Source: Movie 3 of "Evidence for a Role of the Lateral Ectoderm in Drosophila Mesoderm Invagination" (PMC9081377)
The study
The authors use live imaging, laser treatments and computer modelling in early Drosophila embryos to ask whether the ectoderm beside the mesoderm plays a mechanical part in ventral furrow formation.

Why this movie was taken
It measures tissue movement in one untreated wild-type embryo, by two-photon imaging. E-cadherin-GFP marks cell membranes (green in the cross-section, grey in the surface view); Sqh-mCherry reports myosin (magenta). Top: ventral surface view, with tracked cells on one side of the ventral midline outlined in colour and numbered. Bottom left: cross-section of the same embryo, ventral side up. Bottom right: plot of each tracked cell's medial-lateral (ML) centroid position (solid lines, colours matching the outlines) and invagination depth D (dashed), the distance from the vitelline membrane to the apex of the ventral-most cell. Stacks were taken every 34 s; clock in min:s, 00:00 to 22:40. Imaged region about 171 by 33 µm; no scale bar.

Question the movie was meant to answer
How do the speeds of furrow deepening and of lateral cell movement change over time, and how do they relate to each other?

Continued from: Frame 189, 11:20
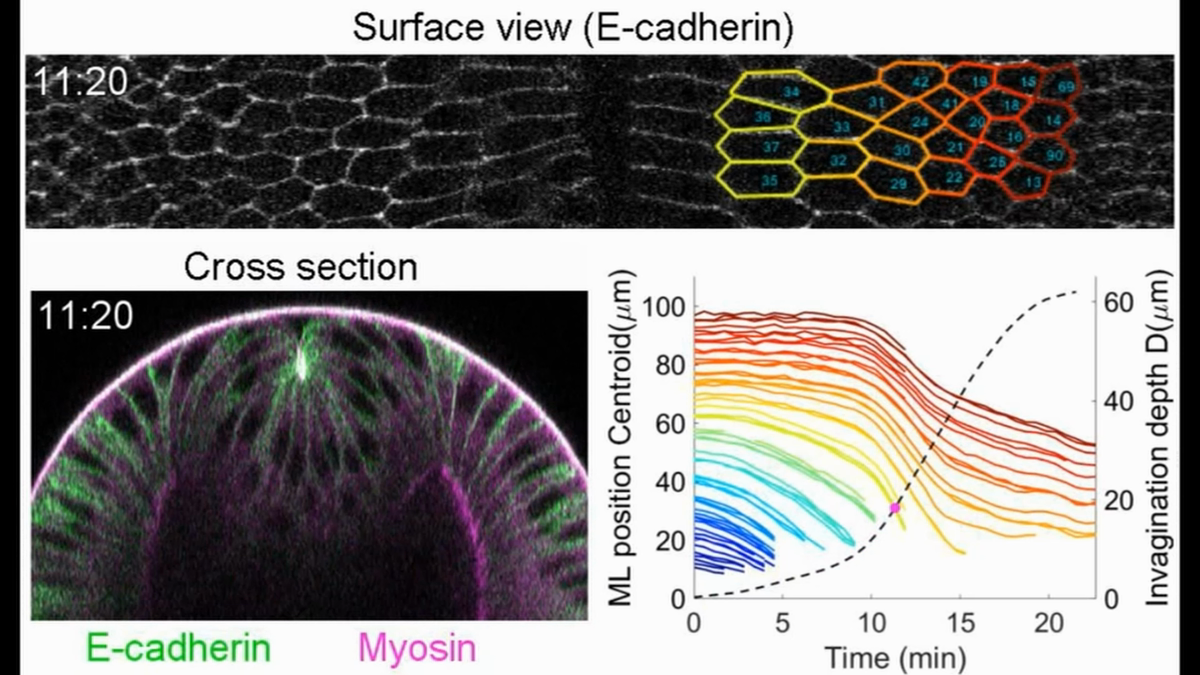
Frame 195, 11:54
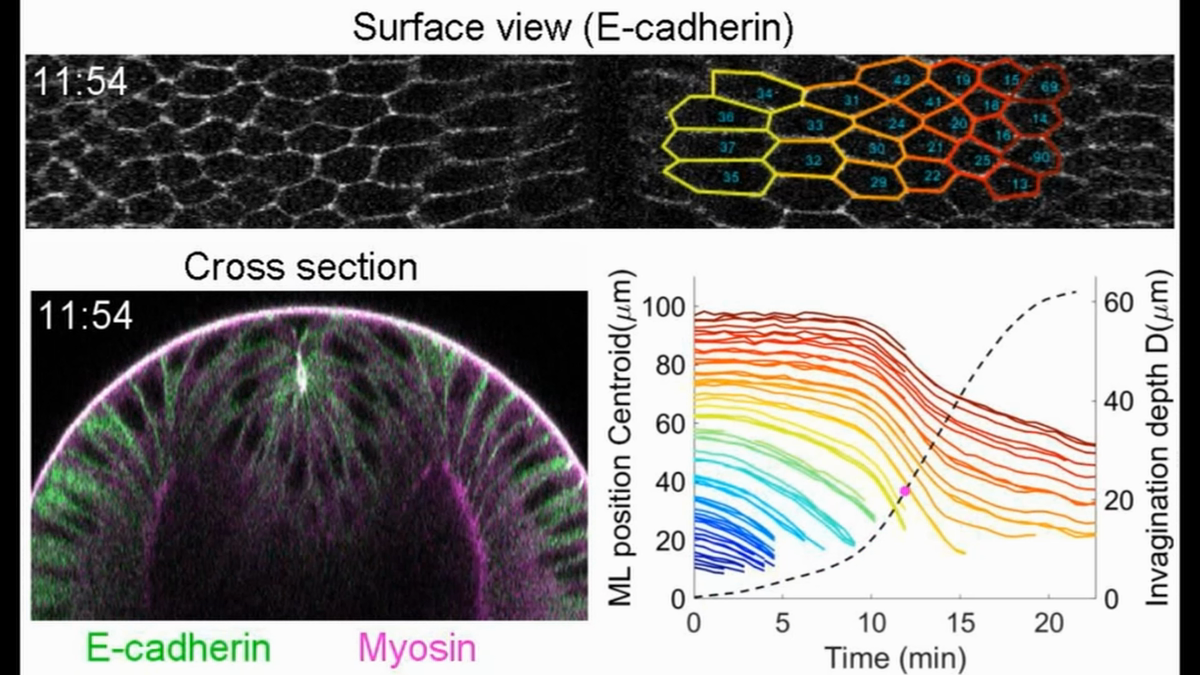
The mesoderm is still plunging at about full speed, and ectoderm is feeding toward the closing furrow. D rises from about 18.5 to 22 µm in 34 s, roughly 6 µm/min, a little faster than before. The constricted apices, rich in E-cadherin and overlapped by Sqh-mCherry, move deeper as a compact vertical streak beneath apposed walls. The ventral bases are diffuse but advance clearly less than the apices, which again favours cell shortening.

The untracked, stretched cells beside the slit are largely lost from the surface, probably by turning inward, as the innermost tracked row takes their place. That row moves about 5–7 µm medially and lengthens along the medial-lateral axis by roughly a quarter, the row behind it moves 5 µm, and middle rows move 3–5 µm. The farthest move about 2.5 µm, no faster than in the last interval. Strain is therefore concentrated at the furrow's shoulder, as local pulling predicts, yet the sustained movement of distant ectoderm still leaves room for a push.

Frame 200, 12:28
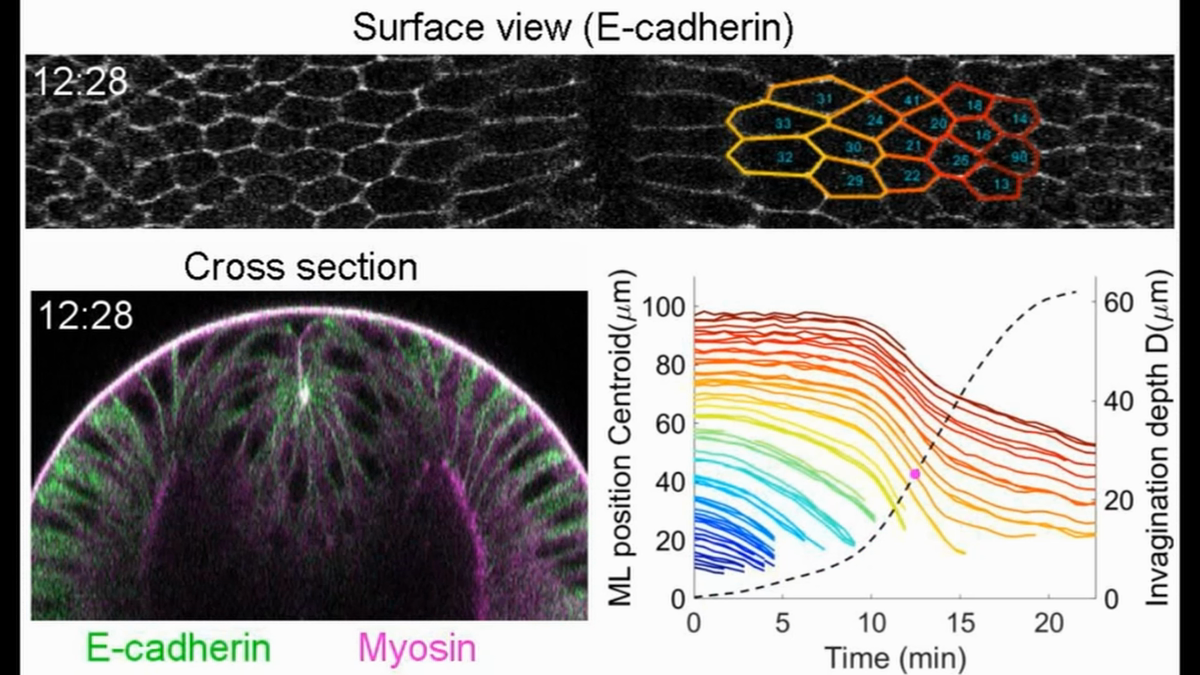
The mesoderm keeps plunging at its peak rate of about 6 µm/min, and the ectoderm now reaches its own top speed. D rises from about 22 to 25 µm in 34 s. The apices, rich in E-cadherin with Sqh-mCherry overlapping, are now a compact knot from which the mesoderm cells fan out. A thin E-cadherin line joins the knot to the surface, so the furrow walls are now closely apposed. The ventral bases advance too in this step, by nearly as much as the knot sinks, so the cells move inward bodily with little shortening.

The previous innermost row is no longer tracked, but its long outlines remain beside the slit, so its medial ends are probably bending inward. The next row takes over the shoulder, moving about 5.5–6 µm medially and lengthening along that axis by roughly 15–30%. Middle rows move 4–5 µm and the farthest nearly 4 µm, about half as fast again as before. Several lateral tracks also stop, probably because those cells meet the field's edge. Strain stays concentrated at the shoulder, as pulling predicts, while the near-uniform movement of lateral rows would fit either transmitted pull or an ectodermal push.

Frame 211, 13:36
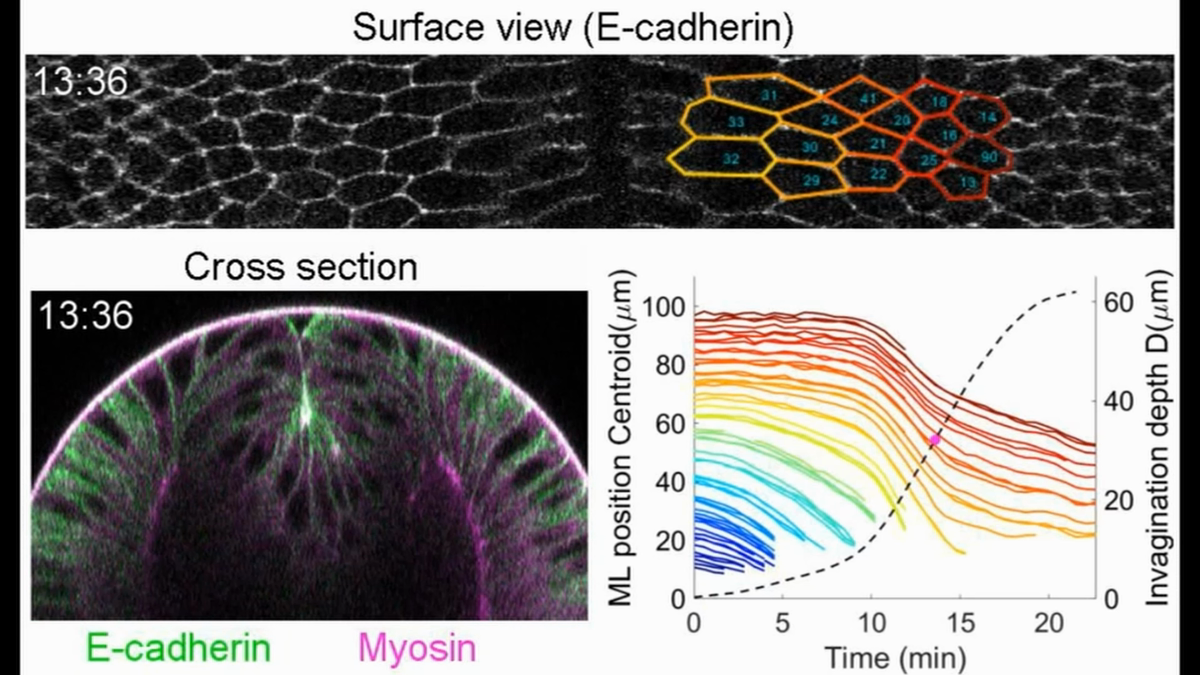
The mesoderm is still sinking at its peak rate, but the ectoderm is beginning to lag. D rises from about 25 to 32 µm in 68 s, steady at roughly 6 µm/min. The farthest tracked row now moves about 3 µm per 34 s, down from nearly 4 µm, and middle rows fall from about 4 to 3 µm within the interval. The shoulder row slows least, at about 5 µm per step.

The shoulder still stretches: one innermost cell hardly changes its distance from the next row, another moves about 2 µm farther ahead of it. Since less ectoderm arrives while D keeps its pace, deepening is probably now sustained increasingly by mesoderm shortening and folding. This argues against ectodermal speed alone setting furrow speed, though a push could still contribute.

In cross-section, the apical knot, where E-cadherin and Sqh-mCherry overlap, stretches into a deeper vertical streak. The faint ends of the fanned cells advance only about 5 µm against the knot's 7 µm, as shortening predicts. Above it, the apposed walls meet the surface in a small E-cadherin-rich Y, probably cells now bending over the lip.

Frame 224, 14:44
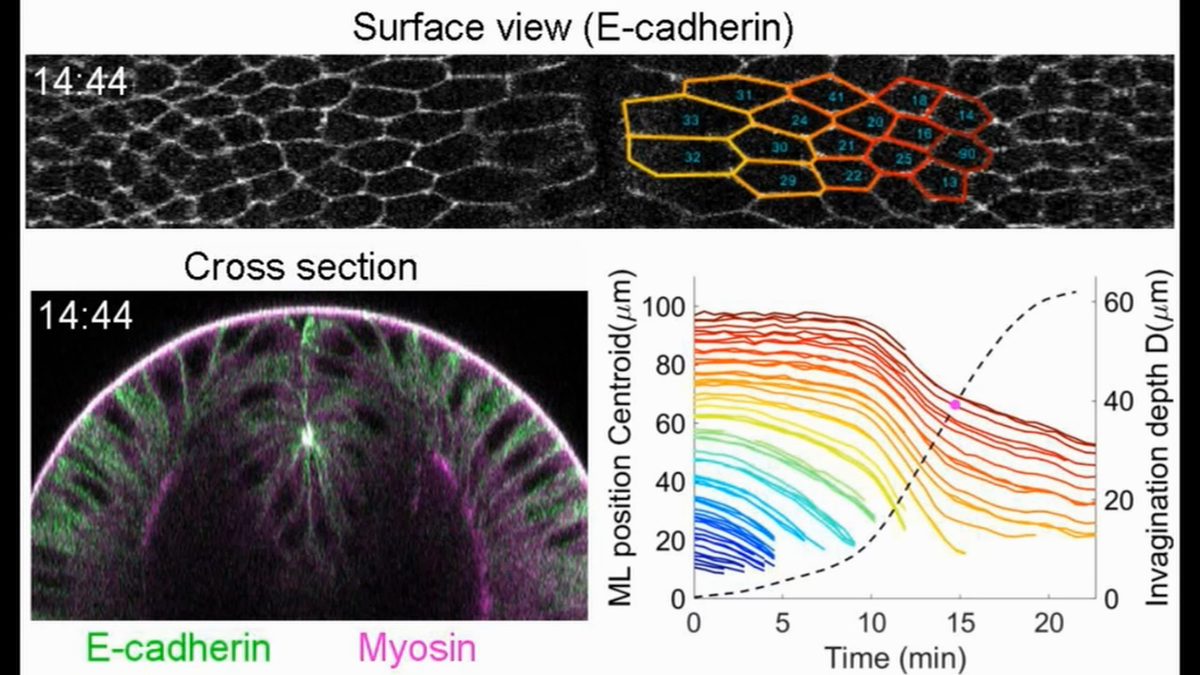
The mesoderm still sinks at its peak rate while the ectoderm keeps slowing, so the two movements are now clearly out of step. D rises from about 32 to 39 µm in 68 s, just over 6 µm/min. The farthest tracked cells slow from about 2.5 to 1.5 µm per 34 s, and most middle rows move about 2–3 µm. The innermost row drops from about 4.5 to 3.5 µm per step.

The innermost tracked cells have reached the furrow's rim, replacing the faint, stretched cells ahead of them, which probably turned inward. Their outlines still lengthen toward the midline and they pull 1.5–3 µm farther ahead of the row behind, so local pulling at the shoulder persists.

In cross-section, the apical knot sinks about 7 µm while the faint ventral bases advance a little less, so the cells are both moving inward bodily and shortening slowly. Together with folding, this probably sustains deepening as ectodermal inflow contributes less. E-cadherin-rich walls above the knot form a longer, closed neck, consistent with cells rolling over the lip.

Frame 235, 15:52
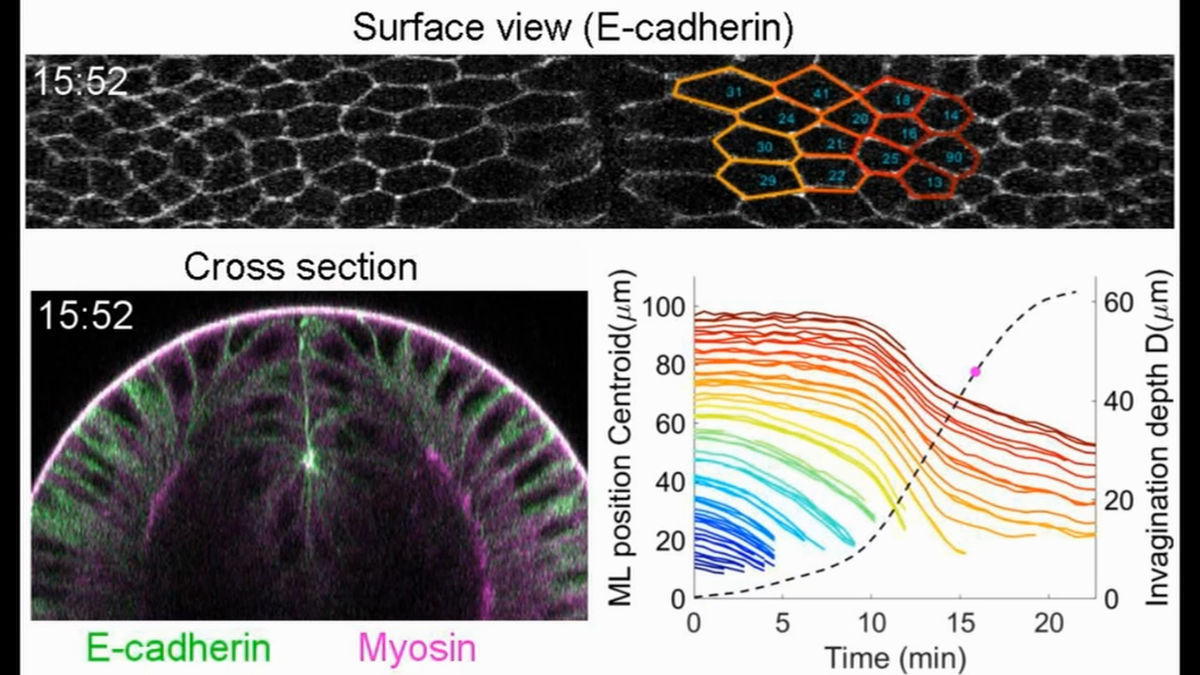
The mesoderm is still plunging but has just passed its peak rate, while ectodermal inflow has fallen much further. D rises from about 39 to 46 µm in 68 s, still just over 6 µm/min at first and then about 5.6 µm/min. The ectoderm moves only about 1.4 µm per 34 s, roughly a third of its peak.

Inner and outer tracked rows now advance almost equally and lengthen by only a few percent, so the sheet slides with little further stretching. The shoulder's local pull has probably eased. The innermost row drops out, but its faint, stretched outlines remain beside the slit, suggesting these cells are bending over the rim rather than already internalized.

In cross-section, a continuous E-cadherin-rich seam joins the surface to the deeper, more compact apical knot, so the apposed walls have zipped into a long neck. The faint ventral bases seem to advance only about half as far as the knot sinks. With so little inflow, mesoderm shortening and folding probably carry most of the remaining deepening.

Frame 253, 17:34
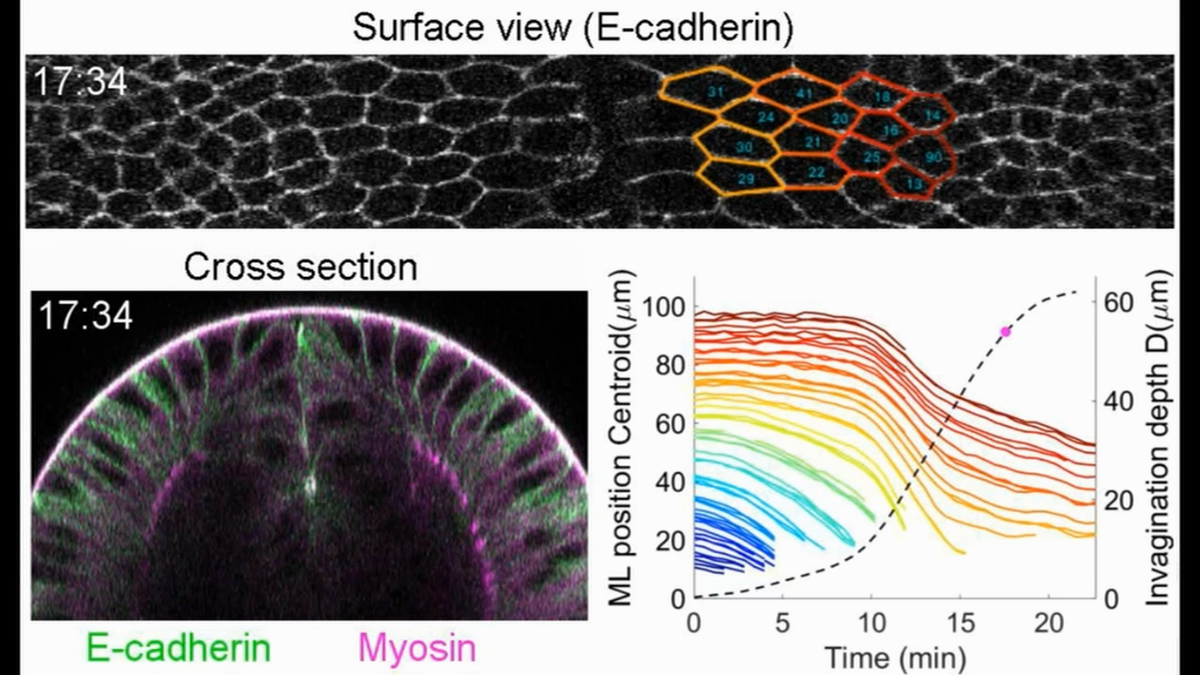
The mesoderm keeps sinking but is now clearly decelerating, while the ectoderm creeps toward the midline at a low, nearly steady speed. D rises from about 46 to 54 µm in 102 s, a little under 5 µm/min, with the smallest gain in the last step. Inner and outer tracked cells all move about 3.5–4 µm, roughly 1.3 µm per 34 s. With hardly any shape change and no rows lost, the sheet translates almost as a unit. Such uniform drift fits a weakly pulled sheet or slow advance of tissue farther out.

The stretched cells between the tracked sheet and the slit shorten at the surface, probably as they turn over the lip. In cross-section, the apical cluster sinks about 8 µm and becomes fainter, though depth-related signal loss could explain the dimming. The seam above it lengthens, with strong E-cadherin at its upper end, where incoming cells meet. Deepening still exceeds inflow about twofold, so mesoderm shortening and rearrangement probably account for much of it.

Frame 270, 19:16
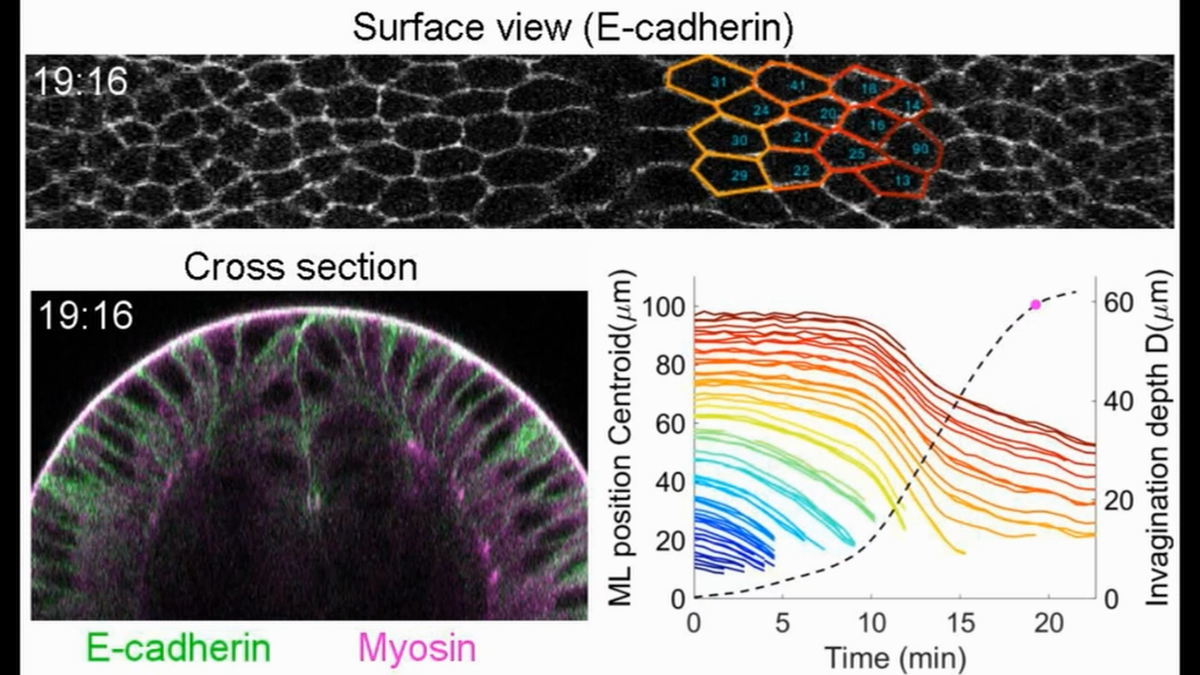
The mesoderm is nearing the end of its inward movement, and ectodermal motion has changed character: lateral cells keep arriving while those at the furrow's shoulder almost stop. D rises from about 54 to 59 µm in 102 s, roughly 3 µm/min, with a smaller gain at each step. The innermost tracked row moves about 1 µm or less, the middle rows about 2–3 µm and the outermost 2–4 µm.

This reverses the earlier gradient, so the tracked sheet now shortens slightly along the medial-lateral axis instead of stretching. The patch also begins to slide along the anterior-posterior axis, by about 1 µm. Recoil of previously stretched cells could contribute, as could a push from tissue farther out or early convergence during germband extension, which would also explain the anterior-posterior shift. Furrow pulling alone explains it poorly, although such late movement says little about what drove the plunge.

In cross-section, the fading apical cluster sinks about 5 µm and the E-cadherin seam becomes gently bent, possibly because tension along the neck has eased. Lateral basal myosin, already much dimmer than at the start, breaks into spots, probably as the last cellularization rings disassemble, though signal loss at depth may contribute.

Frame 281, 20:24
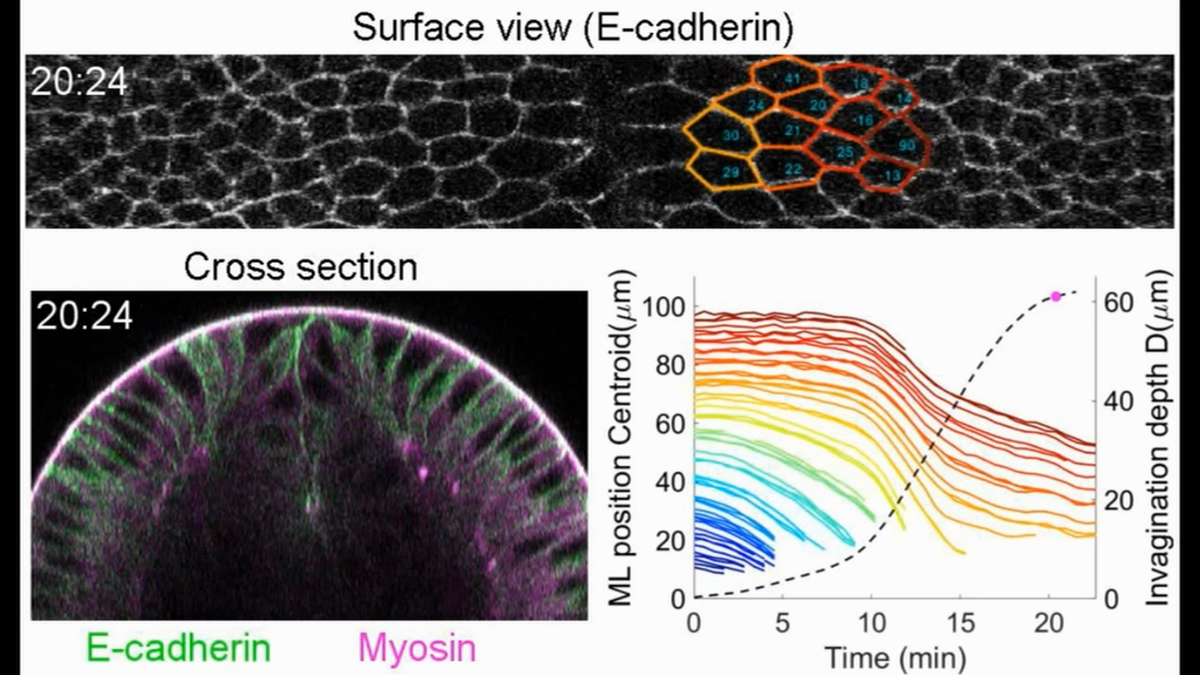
The mesoderm has nearly finished invaginating, while lateral ectoderm still drifts slowly toward the midline. D rises only from about 59 to 61 µm in 68 s, roughly 1.5 µm/min, about a quarter of its peak rate. The innermost tracked row moves about 1 µm and the outermost 1.5–2 µm, so the sheet keeps compacting slightly. Cells on the untracked side also approach the midline, so this is convergence rather than embryo drift. With depth almost at a plateau, active furrow pulling is an even less likely cause; relaxation of stretched cells or force from tissue farther out is more plausible.

Cell 31 drops out because it crosses the field's edge, not because it is internalized. Both flanks shift about 1 µm along the anterior-posterior axis, possibly from early germband extension or whole-embryo movement.

In cross-section, the apical cluster barely sinks and the bowed E-cadherin seam persists, as expected if the neck is no longer taut. Lateral basal myosin remains as scattered spots, consistent with continued ring disassembly.

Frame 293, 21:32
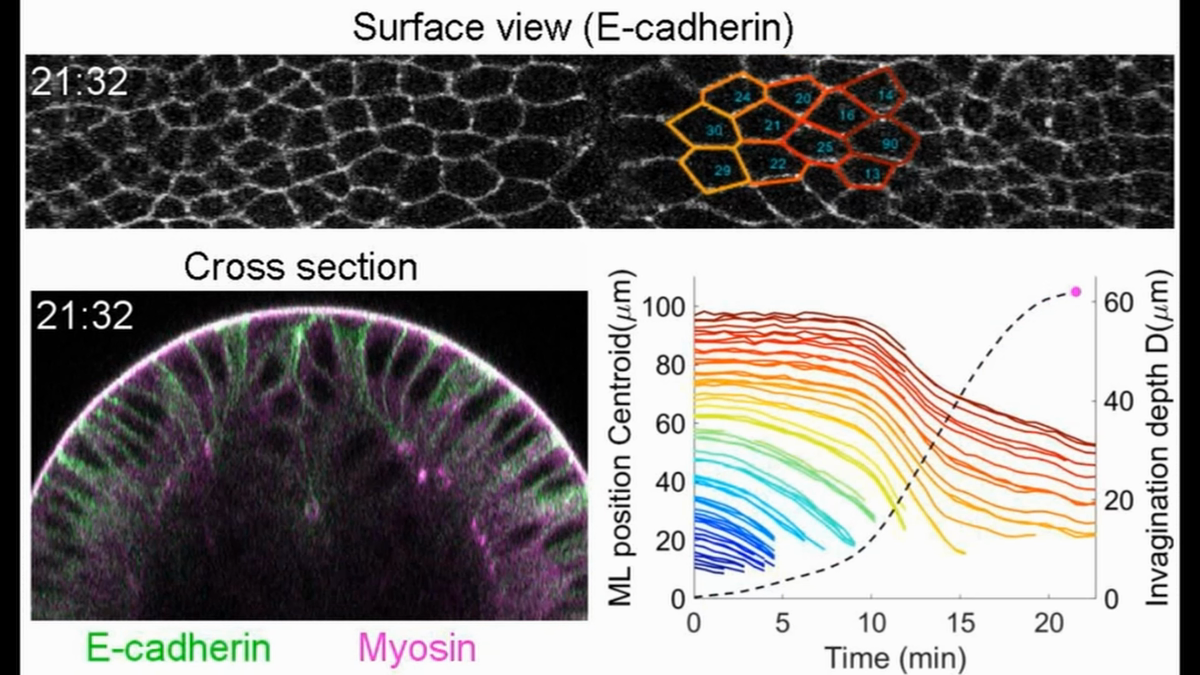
The mesoderm has essentially finished sinking: D gains only about 1 µm in 68 s, reaching roughly 62 µm. Folding forces are now probably nearly balanced by tissue resistance, although a depth plateau does not mean that the cells have become mechanically inactive.

The lateral ectoderm, by contrast, speeds up again. Outer and middle tracked rows move medially by about 3–4 µm and the innermost by 1.5–3 µm, roughly 3 µm/min and more than three times the rate of deepening. Lateral cells on the untracked side also converge by a similar amount, so this is tissue movement rather than embryo drift. The tracked patch hardly changes length, so it advances almost as a unit, and its front cells probably compress or turn in the untracked tissue at the lip. With depth at a plateau, furrow pulling is an unlikely cause; convergence at the start of germband extension or force from tissue farther out fits better. Cells 41 and 18 drop out at the field's edge as the patch moves along the anterior-posterior axis, as germband extension would predict; neither is internalized.

In cross-section, the E-cadherin seam has faded, leaving a small ring at its deep end, perhaps a remnant lumen. Junction remodelling or signal loss at depth could explain the fading; the frames cannot separate them.

